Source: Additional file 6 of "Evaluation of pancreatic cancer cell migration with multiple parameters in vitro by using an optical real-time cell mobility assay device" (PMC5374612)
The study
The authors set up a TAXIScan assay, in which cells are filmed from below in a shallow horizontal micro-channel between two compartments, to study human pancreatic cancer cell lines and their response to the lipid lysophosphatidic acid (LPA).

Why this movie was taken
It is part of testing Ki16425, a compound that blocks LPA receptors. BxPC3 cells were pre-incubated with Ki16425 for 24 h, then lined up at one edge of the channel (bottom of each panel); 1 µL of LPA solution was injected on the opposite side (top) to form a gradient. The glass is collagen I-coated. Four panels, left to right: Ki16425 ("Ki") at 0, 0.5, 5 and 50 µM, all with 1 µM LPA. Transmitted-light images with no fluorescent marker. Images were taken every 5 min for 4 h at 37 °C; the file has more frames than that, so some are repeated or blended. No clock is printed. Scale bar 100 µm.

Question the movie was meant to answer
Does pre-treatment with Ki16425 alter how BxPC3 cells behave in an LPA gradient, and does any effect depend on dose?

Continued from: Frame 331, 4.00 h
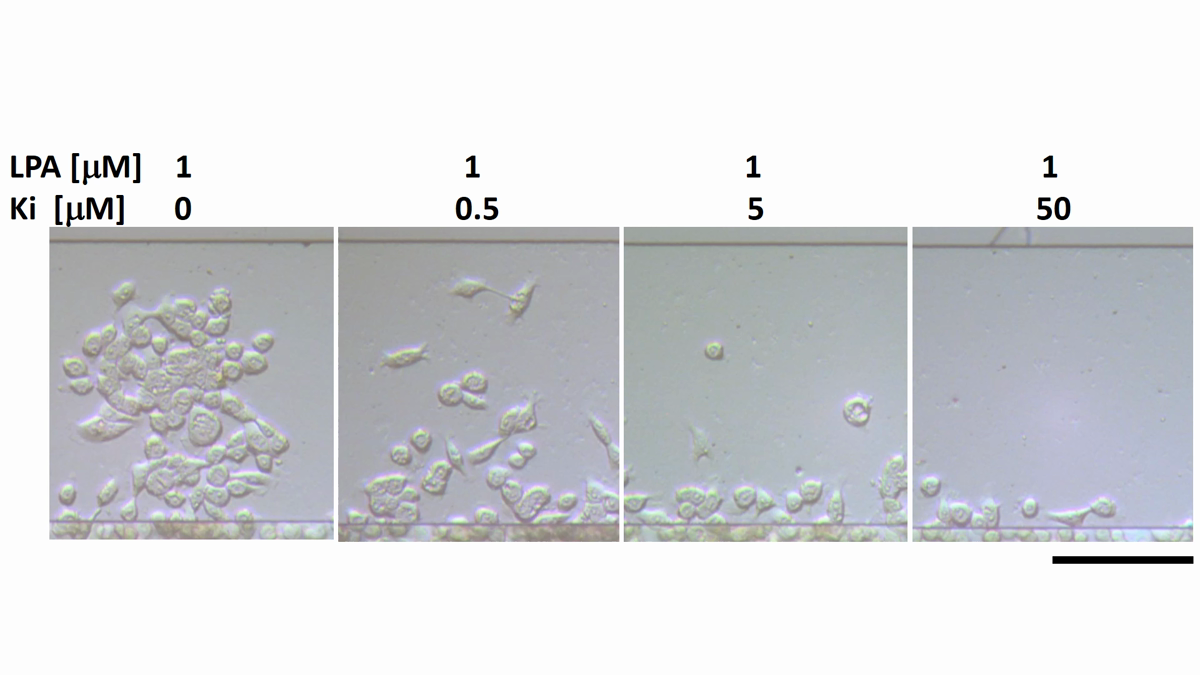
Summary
BxPC3 cells enter the channel by gripping collagen, extending actin-driven protrusions and pulling their bodies forward. LPA receptors are known in other cells to feed this cycle through Rac and RhoA. All cells began round and unspread at the edge. By 0.11 h some were bulging across it in every condition. Untreated cells advanced at about 1.5 µm/min, reached about 140 µm by 1.33 h, then slowed; a late surge took the leader to nearly 170 µm by 3.09 h. Cells at 0.5 µM Ki16425 entered later and in smaller numbers, but their leaders caught up by 2.40 h and ended near 168 µm. At 5 µM few cells left the edge zone, several moved back, and the leader ended near 125 µm. At 50 µM one round cell remained in view beyond the edge at 1.33 h; later arrivals stayed within about 30 µm. Some round, stalled cells were dividing: one at 5 µM and one untreated cell split in two, and round cells at 0.5 and 50 µM showed a metaphase-like band. By the last recorded image, held from 3.71 h, untreated cells had gathered into tight patches.

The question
Yes: Ki16425 pre-treatment reduced migration, and the effect grew with dose. The 1.33 h frame shows it best, with entry falling at each dose. The 2.40 h and 4.00 h frames show that 0.5 µM mainly delays the leaders, 5 µM limits most cells and 50 µM nearly abolishes sustained advance; by the end, cell-covered area beyond the edge is roughly a half, a fifth and a tenth of the untreated value. Movement along the edge, late spreading and a metaphase-like cell at 50 µM argue against gross toxicity. In mouse pancreatic cancer cells, Ki16425 likewise abolished chemotaxis without lowering cell speed [PMC6863394]. The movie answers clearly for migration in this run, but only partly for chemotaxis or receptor mechanism: it has no LPA-free control, no measured gradient and one field per dose, and the 0.00 h frame shows unequal starts. In the study's LPA dose movie, LPA-free cells also leave the edge and a few go well beyond 30 µm, so 50 µM may block more than the response to added LPA, although that was a separate run.

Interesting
1. Cells at 50 µM emerged late, after about 1.5 h, and moved along the edge, one at about 2.5 µm/min. Block may fade as Ki16425 dissociates or LPA accumulates, leaving motility without guidance; alternatively, the edge itself may guide cells. Confidence: moderate for the behaviour, low for the cause. Test: maintain or wash out the drug, include uniform and no LPA, and track directionality.

2. Fronts at 0 and 0.5 µM both slowed around 150-170 µm despite different entry times, yet untreated BxPC3 cells cross the whole channel in the study's other 1 µM LPA movies. A weaker or flattened gradient in this run, receptor desensitisation, or LPA breakdown by cells could explain this; mouse pancreatic cancer cells do consume LPA quickly [PMC6863394]. Confidence: moderate for slowing, low for cause. Test: image a tracer, measure LPA and replenish it.

3. Untreated cells coalesced, while pairs at 0.5 and 50 µM stayed joined by thin tethers. Cadherin adhesion may compete with individual migration, although crowding could produce patches, and tethers could be unfinished divisions or retraction fibres. Confidence: moderate for coalescence, low for cadherin. Test: image labelled E-cadherin and a midbody marker, block E-cadherin and vary cell density.

